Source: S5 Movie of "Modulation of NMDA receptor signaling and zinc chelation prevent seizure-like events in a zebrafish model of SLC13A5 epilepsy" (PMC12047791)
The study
The authors made zebrafish lacking one or both counterparts of the human epilepsy gene SLC13A5 (slc13a5a and slc13a5b), which encodes a citrate transporter, and compared brain activity, metabolism and behaviour in mutant and wild-type larvae.

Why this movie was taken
It is the wild-type recording for the hindbrain, to be set against double-mutant larvae; the forebrain and midbrain were filmed too. The larva is 3 days post fertilization and carries Tg(elavl3:Hsa.H2B-GCaMP6s), a neuron-specific calcium sensor fused to a histone (green, brighter when calcium rises). It was raised in PTU to prevent pigment, immobilised with α-bungarotoxin and tricaine, and embedded in agarose. No drug under test was given. Single confocal plane, 10X, one panel, one channel. Movies were acquired at 9.6 frames per second for about 5 min; the caption says 1,000 fps, and the file has 360 frames, so the real time per frame is uncertain. No clock or scale bar is visible; orientation is not stated.

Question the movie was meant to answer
What calcium activity, if any, do hindbrain neurons of an immobilised wild-type larva show, and how often, how strongly and where?

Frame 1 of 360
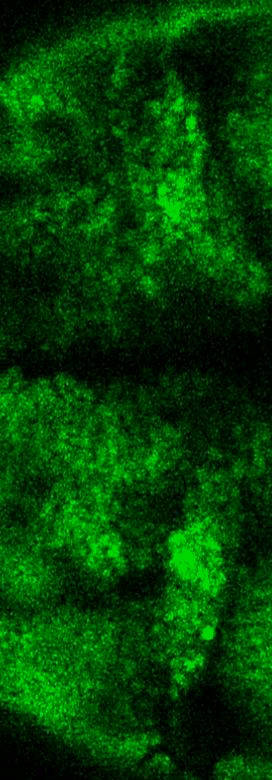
The hindbrain of this 3-day-old larva is a paired structure, its two halves separated by a dark midline that is probably ventricle or midline tissue poor in labelled neurons. The elavl3 promoter drives H2B-GCaMP6s in differentiated neurons, so signal marks their nuclei, while progenitor zones and axon-rich neuropil should stay dim. When a neuron fires, calcium enters through voltage-gated channels and synaptic receptors and spreads into the nucleus. The histone-bound sensor therefore reports bursts of firing as slow rises, not single spikes.

The recording asks how much spontaneous activity wild-type circuits produce, as a baseline for mutants lacking the citrate transporter, whose loss could alter neuronal metabolism and excitability. α-Bungarotoxin blocks transmission to muscle, whereas tricaine blocks sodium channels and may itself quiet the brain.

At this moment neurons on both sides carry measurable signal, with a dense, bright cluster in each half at roughly mirror-image positions and a few isolated bright nuclei beside them. That symmetry suggests matching neuronal populations, possibly tightly packed or strongly expressing the sensor. One frame cannot tell high resting fluorescence from active calcium entry; only a rise and decay in the same cells would show activity.

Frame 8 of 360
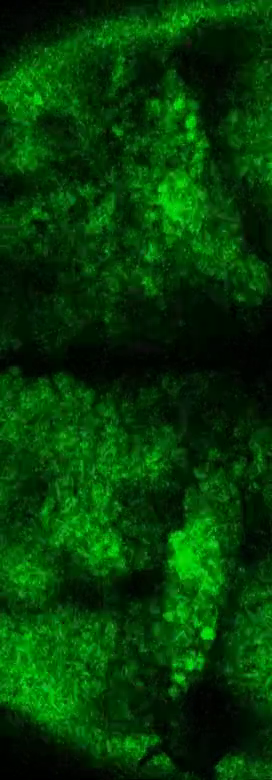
Hindbrain neurons show no clear calcium event over this interval. The paired clusters and the isolated bright nuclei beside them keep their positions and roughly the same signal, and neither half rises or fades as a group. Fine-grained differences within the neuron-rich tissue near the midline do not persist in individual nuclei and come with changes in noise and compression, so they are not evidence of firing.

The steady clusters favour high sensor content, dense packing or raised resting calcium over a brief shared burst. Sustained firing remains possible, because H2B-GCaMP6s decays over seconds and this stretch may last less than one second or several, depending on the true frame interval. Weak or sparse spiking could also go undetected, and tricaine may be reducing it. So far the wild-type baseline shows no large synchronous discharge.

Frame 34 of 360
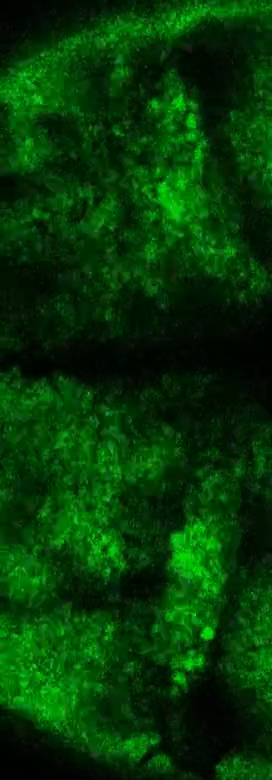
Hindbrain neurons stay at a stable baseline over this interval, with no convincing calcium event in any cell or group. The brightest isolated nucleus beside one cluster holds its signal throughout, as do its smaller neighbours and both paired clusters. The neuron-rich tissue nearer the midline changes only in grain, with no nucleus rising and then decaying. The slight late dimming is shared across regions, so it more likely reflects imaging or compression than neurons falling silent together.

This persistence further weakens the idea that the bright cells were caught in a brief burst. If the 360 frames span the full five minutes, nearly half a minute has passed since the start, long enough for H2B-GCaMP6s to decay substantially after one burst. If they play at 9.6 frames per second, only about 3.5 seconds have passed and a slow decay could still be hidden. Stable sensor content or steady tonic firing both fit, and tricaine may be suppressing bursts.

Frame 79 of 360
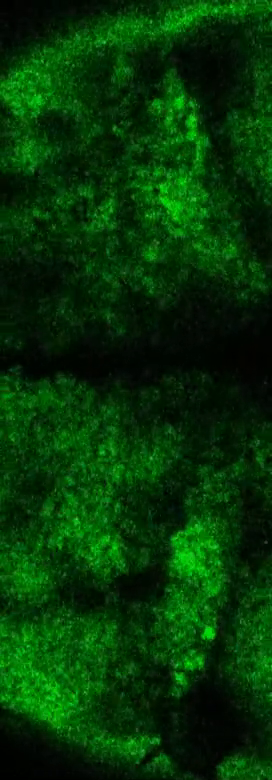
Hindbrain neurons remain at baseline, with no calcium rise and decay in any nucleus, in either paired cluster or across the two halves. The brightest isolated nucleus stays bright throughout and looks marginally smaller only at the end, a change no larger than the noise. Its neighbours and the neuron-rich tissue nearer the midline keep their relative signal.

Even on the shorter time estimate, about eight seconds have now passed since the start, enough for H2B-GCaMP6s to fade appreciably after a single burst. The bright nuclei are therefore unlikely to have been caught in one brief discharge. High sensor content is probably the simplest explanation, though steady tonic firing or raised resting calcium would look the same, and a nucleus near detector saturation could hide small changes. So far this wild-type hindbrain shows no seizure-like synchrony, but the dampening effect of tricaine and the sensor's poor sensitivity to sparse spikes mean that the neurons cannot be called silent.

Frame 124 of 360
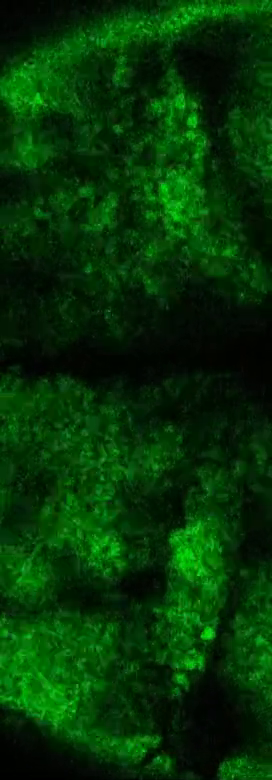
Two cells, probably neurons, begin a modest calcium rise near the end of this interval, the first focal activity in the recording. They lie in the tissue across the dark gap from the cluster that carries the brightest isolated nucleus. Their signal climbs by roughly 70 to 80 percent from about frame 115 onward and is still raised at frame 124, while the tissue between them stays put. Both spots are a little broader than a nucleus, so the cells may sit slightly out of focus.

Their rises begin within a few frames of each other, under half a second at 9.6 frames per second or about three seconds if the file spans five minutes. A shared input could explain that, but chance could too. The paired clusters, the brightest nucleus and the tissue nearer the midline show no event, so activity here is local and weak, not a coordinated discharge. The smoother texture at the end is compression across the whole field.

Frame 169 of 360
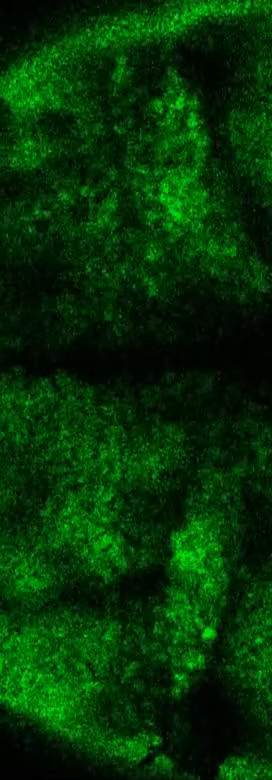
A single cell in the half opposite the brightest nucleus, probably a neuron, shows a brief calcium rise and decay around frame 149. It lies in the sparser tissue alongside that half's cluster, nearly doubles its signal and is back to baseline within about ten frames. The two weakly active cells across the dark gap on the other side fade back to baseline by about frame 136, completing the rise and decay expected of short bursts of firing.

Almost together with the single cell, a broad spot at the outer lateral margin of the same half more than doubles in signal and fades by about frame 160. It is almost twice as wide as a nucleus and lies at the edge of the head, so it may be an out-of-focus neuron, a peripheral ganglion cell or a skin cell, and it should not be counted as hindbrain firing.

Both paired clusters and the brightest isolated nucleus show no event. Wild-type activity is therefore present but scattered, with single cells acting without recruiting their neighbours; weaker spiking below the sensor's reach, or dampened by tricaine, remains possible.

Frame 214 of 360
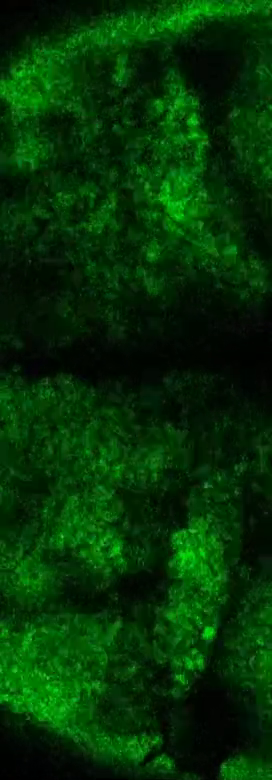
Hindbrain neurons are quiet for most of this interval, but one nucleus starts to brighten in its last frame. It lies at the medial edge of the lateral tissue, on the same side as the brightest isolated nucleus, and its signal is already well above its steady baseline at frame 214, so calcium is probably entering after a burst of firing. The broad spot at the outer margin of the opposite half also begins to rise again. Both paired clusters and the brightest nucleus show no event, and the smoother tissue at the end is compression across the whole field.

By now at least 22 seconds have passed, or about three minutes if the file spans the full recording. In other studies, unanaesthetised larvae show hindbrain rhythms tied to eye and swim movements. Nothing that organised is visible here. Tricaine may contribute: one study found that it reduces stimulus-driven hindbrain responses (PMC8996001), whereas another, using this sensor line, found only mild effects on hindbrain activity (PMC11458748). Young circuits, a plane with few active cells and a sensor that misses sparse spikes could also explain the quiet.

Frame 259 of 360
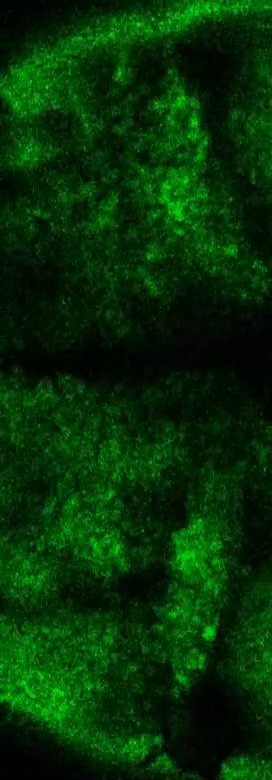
Two single cells in the lateral tissue, probably neurons, fire one after the other, the clearest calcium transients so far. The nucleus at the medial edge that had just begun to brighten peaks at frame 216 at more than twice its baseline. A second, about six nuclear diameters away, peaks near frame 221 at about twice its baseline. Both climb within a few frames and decay over the next several to baseline, as a burst of firing should look.

Their decay also bears on the clock. The time constant is a little under 4 frames: about 3 seconds if the file spans five minutes, but only 0.4 seconds at 9.6 frames per second, which is quick even for ordinary GCaMP6s (half-decay about 0.55 seconds, PMC7614507). The slower clock is therefore more likely.

In the opposite half, the broad spot at the outer margin rises twice more, around frames 220 and 243, so it is a recurrently active cell of uncertain type. Another bright spot, cut off by the field border across the dark gap, rises slowly to a peak near frame 241 and then fades. Both paired clusters stay without an event. Activity is now sparse but clearly present, near-coincident at some sites, and far from a shared discharge.

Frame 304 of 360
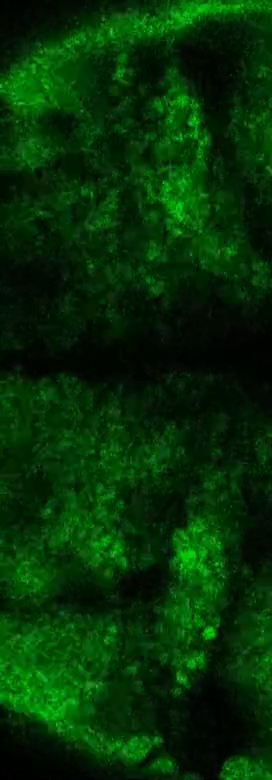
A single cell in the half opposite the brightest nucleus, probably a neuron, produces a clear calcium transient. It lies in the sparser tissue alongside that half's cluster, about one nuclear diameter from the cell that fired briefly around frame 149, so it is probably that cell's neighbour. Its signal doubles, stays high from about frame 264 to 274, and returns to baseline by about frame 290 after a smaller second bump. That course suggests prolonged or repeated firing lasting about one second at 9.6 frames per second, or about eight if the file spans five minutes.

On the other side, a small patch at the medial edge of the lateral tissue brightens weakly around frames 277 and 287, close to the noise. The two lateral cells that fired earlier stay at baseline. The lateral tissue is diffuse and few nuclei can be resolved in it, so out-of-focus neurons or autofluorescence may hide further activity there.

Neither paired cluster rises and decays, and no event crosses the midline. Wild-type activity remains local and not seizure-like.

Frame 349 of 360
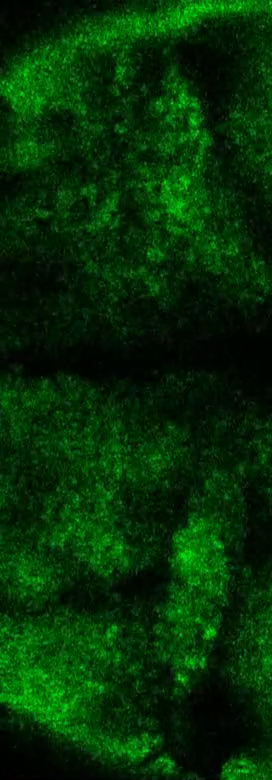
One cell at the medial edge of the lateral tissue, probably a neuron, shows two small calcium rises. Its signal climbs to about one and a half times baseline around frame 331, falls back by about frame 338, and rises again to a similar level near frame 348, where it still is at the end of this interval. The gradual climb and fall suggest weak, repeated firing. It lies between the two lateral cells that fired one after the other earlier, so this margin holds several active cells.

The small patch nearby, noted earlier, also becomes more distinct, with weak maxima around frames 338 and 349. Its fluctuations partly follow those of the active cell over this stretch, so the two may share input or scattered light, but they stay close to the noise.

Both paired clusters keep dimming slowly without an event, as bleaching would produce, and the brightest isolated nucleus looks a little less distinct for the same reason or through lost image detail. After about 36 seconds, or 4.8 minutes, this wild-type plane shows scattered single-cell transients and no seizure-like synchrony. Tricaine and the insensitivity of the nuclear sensor to sparse spikes could hide more.

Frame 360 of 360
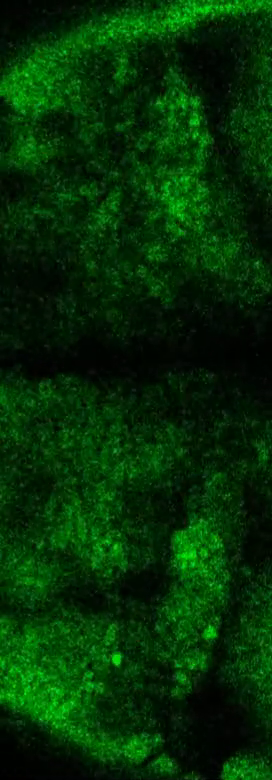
The cell at the medial edge of the lateral tissue now fires strongly, giving the largest calcium rise of the recording. After its two smaller rises it dips near frame 354, then climbs to about three times its resting level and becomes one of the brightest nuclei in the plane at frame 360. The faint patch beside it persists separately and so was not this cell.

A burst of firing that drives calcium into the nucleus is the likeliest cause, and the smaller rises beforehand suggest a cell whose firing was building up. Most of the rise takes about 0.2 seconds at 9.6 frames per second, quick for H2B-GCaMP6s, or nearly 2 seconds if the file spans five minutes, which fits better. A cell moving into focus is less likely because its surroundings stay put, but the recording ends before any decay.

The nearby patch and another spot stand out only in single last frames, too briefly to call them active neighbours. Both paired clusters show no event, so wild-type activity ends as it has been: sparse, local and not seizure-like, with tricaine possibly limiting it.

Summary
Hindbrain neurons carry H2B-GCaMP6s in their nuclei. Firing opens voltage-gated channels and synaptic receptors, calcium reaches the nucleus, and the sensor brightens, reporting bursts better than single spikes. No cell showed a clear event up to about frame 110. Sparse transients then appeared, mostly in single, probably neuronal, cells: two weak ones across the dark gap beside one cluster (frames 115 to 135), a brief one in the opposite half (149), two strong ones in lateral tissue (216 and 221), one cut off by the field border (241), and one doubling in the opposite half (264 to 274). A cell at the medial edge of the lateral tissue rose weakly around frames 331 and 348, then to about three times its resting level by frame 360, where the movie ends. A broad spot at the outer head margin rose three times (151, 220 and 243), but its cell type is unclear. The paired, roughly mirror-image clusters never rose and decayed as groups; they dimmed by about a third, fastest at the start, which fits bleaching. The brightest isolated nucleus persisted throughout, probably because it holds much sensor.

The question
Wild-type hindbrain tissue shows sparse, local calcium activity. About eight nucleus-sized sites each give one clear or probable main transient in 360 frames, and the broad marginal spot gives three. Peaks range from about 1.7 to 3 times baseline, and most complete transients last about 6 to 16 frames at half height: 0.6 to 1.7 seconds at 9.6 frames per second, or 5 to 13 if the file spans five minutes. The two clearest decays have time constants of just under 4 frames, about 3 seconds on the slower clock and 0.4 on the faster; the slower suits this sensor better. Sites lie in both halves, mainly away from the bright clusters and often in lateral tissue, some of which may be outside the hindbrain proper. No synchronous discharge within a cluster or across the midline was seen, although some single-cell events fall close together. Weak spikes, other planes and tricaine limit the conclusion: tricaine reduced stimulus-driven hindbrain responses in one study (PMC8996001) but affected spontaneous hindbrain activity only mildly in another (PMC11458748). No mutant is shown for comparison.

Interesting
1. Three cells along the same lateral tissue fire at different times, two of them within about five frames of each other. They could be a small local ensemble, a peripheral ganglion, or independent cells that coincided by chance. I am confident of the rises, but not of the link. Longer recordings without tricaine, with single-nucleus traces and correlations, would test this.

2. A few nuclei beside the clusters stay bright throughout. They may express more sensor, fire tonically, or be stressed cells with raised calcium, and the brightest may be near saturation. Their persistence is clear, but its cause is not. A nuclear red reference would separate sensor content from calcium; a stronger sodium-channel block would test for firing, and a cell-death stain for stress.

3. Mirror-image clusters stand out from surrounding tissue, yet the clear transients occur elsewhere. They could be matched hindbrain nuclei that are quiet here, or regions where neurons are densely packed, so that single events are hard to see. The symmetry is convincing, but the identity is a guess. Registration to a zebrafish brain atlas and transmitter-specific reporter lines would identify them, and imaging at successive ages would test maturation.

